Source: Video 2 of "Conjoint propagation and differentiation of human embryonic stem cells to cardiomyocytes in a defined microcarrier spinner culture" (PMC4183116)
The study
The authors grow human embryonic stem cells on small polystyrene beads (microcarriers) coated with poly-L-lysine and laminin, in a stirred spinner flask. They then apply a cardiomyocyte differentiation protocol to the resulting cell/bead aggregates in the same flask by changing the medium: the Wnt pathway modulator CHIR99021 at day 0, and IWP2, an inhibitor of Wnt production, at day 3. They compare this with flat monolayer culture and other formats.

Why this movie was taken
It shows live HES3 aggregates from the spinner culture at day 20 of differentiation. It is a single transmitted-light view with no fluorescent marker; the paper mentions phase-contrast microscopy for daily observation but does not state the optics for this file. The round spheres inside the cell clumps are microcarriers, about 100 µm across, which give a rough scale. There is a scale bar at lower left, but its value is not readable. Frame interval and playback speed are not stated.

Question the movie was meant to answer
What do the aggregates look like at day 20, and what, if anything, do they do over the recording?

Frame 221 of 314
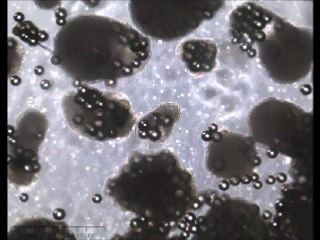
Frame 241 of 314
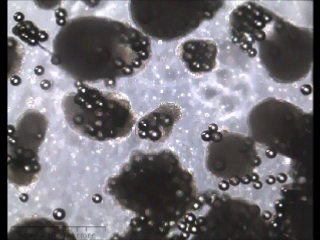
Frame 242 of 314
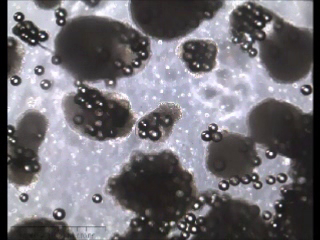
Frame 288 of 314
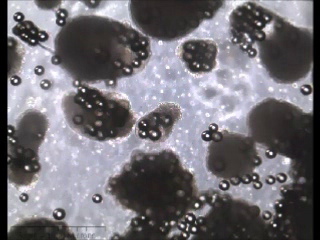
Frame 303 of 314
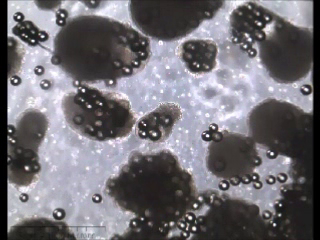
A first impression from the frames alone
The large smooth aggregate roughly doubles its event rate late in the movie. From the notes: its outward slides come at 29, 76, 117, 160, 201, 240 and 287, spacings of 39 to 47 frames. Extra shifts at 261 and 304 make the last sequence 240, 261, 287, 304, spacings of 21, 26 and 17, about half the earlier period. Established knowledge: release of 2:1 conduction block, or a second pacemaker, can double the rate of cardiac tissue. Inference: this tissue may have been following every second impulse of a faster source, or may have begun to drive itself. A confound: the 261 shift comes just before the touching bead-poor aggregate contracts (264), so it could be a passive pull or triggering between them. The 304 shift occurs while the studded tissue rests and has no such partner reported.

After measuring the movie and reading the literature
Beating clump adds two extra beats
One clump of lab-grown human heart cells twitched about once every 42 frames for most of a short clip, then made two extra twitches of normal size near the end, for reasons the clip cannot show.

What cannot be said comes first: this movie has no electrical signal, and the finding is two extra events in one aggregate, the second cut off by the end of the file. The cause is therefore untested.

The clip shows several day-20 human cardiac aggregates, at least some beating at their own pace. The one in question is smooth, pressed between a bead-poor aggregate and a dark bead-rich mass, and is pulled about by both. Tracking its lower-edge bead against the notch beside it isolates nine twitches, at frames 30, 76, 117, 157, 201, 240, 262, 288 and 305, each about 1 px against resting noise of 0.03 px. Spacing is 39-46 frames up to frame 240, then 22, 26 and 17. The first reader's observation is confirmed.

Both extras look like contractions of this tissue. They share the regular size and bead direction, and their internal movement correlates 0.84 and 0.83 with the regular pattern, against at most 0.28 in ten controls. The bead-poor aggregate contracted at 99 without a twitch following and hardly moves at 304; the studded mass is relaxing or resting. Several measurements weaken this. Two regular twitches match the pattern less well (0.57, 0.47). Neighbour contractions also deform the aggregate somewhat (0.20-0.27 px). The dark mass edge moves up about 0.35 px in both extras and may take part. At 262 the bead-poor aggregate follows by only one image update. A small pull at the junction seems to precede each twitch, but I paired it by hand and a second detector missed it before 262 and 288. The steady rhythms of two other aggregates exclude a playback change at 262 but are last seen at 283, before 305; the upper-left aggregate also has denser late events. I put active contraction at about 88%.

The halved mean spacing suits release of 2:1 block, but the late spacings are uneven, and the search for a fast source was inconclusive. An interpolated second focus, or a bout of faster automaticity, fits as well. The only other movie, a monolayer, beats steadily in 3 of 3 regions.

The source paper uses this video only to support that 73.6% of aggregates beat; the passages and figures I opened give no rhythm data. Human cardiac spheroids and patients with competing pacemakers show locking, blocked beats and bigeminy (PMC12900431). What remains new is one spontaneous example among touching, unpaced aggregates: real, short and of a familiar kind. Calcium imaging over a longer recording would decide the mechanism.

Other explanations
Pull by the bead-poor aggregate (about 5% for 262, 1% for 305). For: its contraction starts at 264, one update after the twitch, within timing error. Against: the contraction at 99 gave no twitch (1 of 1 control), it moves right while the smooth aggregate moves up-left, and at 304 it hardly moves.

Pull or recoil of the studded or dark mass (about 7%). For: these masses do carry the aggregate, and the dark edge moves up about 0.35 px in both extras. Against: carried shifts near 18, 62 and 101 have no local twitch; the twitch survives subtraction of the notch; the previous twitch has already relaxed (246 and 294) before each extra.

Playback or codec artefact (about 1% for 262, 2% for 305). Against: other aggregates keep their periods through 262, background bead still. The 305 event is not bracketed by those clocks.

Release of 2:1 block. For: mean interval halves (42.0 to 21.7), and 262 lies midway between 238 and 288. Against: late spacings 22, 26, 17 are uneven; no hidden movement at earlier mid-intervals. The patch search for a 21-frame rhythm before 232 gave top hits with fast fractions 0.2-0.36, most with small motion, but a few near (178,82), (228,82) and (258,92) had SD 0.3-0.4 px and were not followed up. So a fast source is neither found nor excluded.

Interpolated focus. For: extras at the junction come 21 and 18 frames after the beats aligned with the studded mass, and that longer rhythm is kept. Against: only two cases, hand-paired.

Faster automaticity. For: early spacings already vary (39-46) and the last is shortest. Against: spacings 22, 26, 17 do not shorten steadily.

Trigger by a neighbour's pull: untested.

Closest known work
Nearest: PMC12900431 (opened at passages). Light-paced human stem-cell cardiac spheroids and patient ECGs; phase resetting and modulated parasystole give 2:1 locking with blocked beats and bigeminy. Same: two competing human cardiac oscillators with hidden or interpolated beats. Differs: imposed stimuli and voltage imaging. What is left as new: a spontaneous change from about 42 to about 22 frames in one of several touching, unpaced aggregates on microcarriers, seen once.

PMC8178324 (opened at passages): joined cardiomyocyte clusters synchronise at a longer interval, more than twice that of the small cluster, and shorten again on separation. Differs: contact was manipulated.

PMC5797104 (opened at passages): theory of mechanically driven cardiomyocytes, with a bursting regime. Differs: single cells, pacing takes minutes.

PMC4452796 (opened at passages): rat monolayers with pauses between faster bursts. Differs: species and format.

PMC6773847 (opened at passages): beat rate variability of hESC and hiPSC cardiomyocytes; drug study.

PMC7031392 (opened at passages): circulating waves in hiPSC rings; different event.

PMC8313529 (abstract only): compression raises spheroid beating frequency.

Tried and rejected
First tracker had a sign error and diverged; replaced in a check.

Raw bead track mixes transport with the aggregate's own twitch; replaced by bead minus notch.

Aggregate-based junction-pull detector missed 257 and 283, so a fixed order of pull and twitch is a hand-paired result, not a proven one.

Search of 618 patches for a fast early source: inconclusive.

Field-wide acceleration: the distant upper-left aggregate also has denser late events (18, 150, 238, 280, 310), which speaks against a purely local change; the studded mass and upper-right aggregate stay steady to 283, so 2 of 3 distant comparisons do not accelerate. A shared cause is not excluded.

Long last twitch (at least 10 frames, against 5-8 above threshold): not interpreted.

Seconds per frame unknown, so no rate per minute.

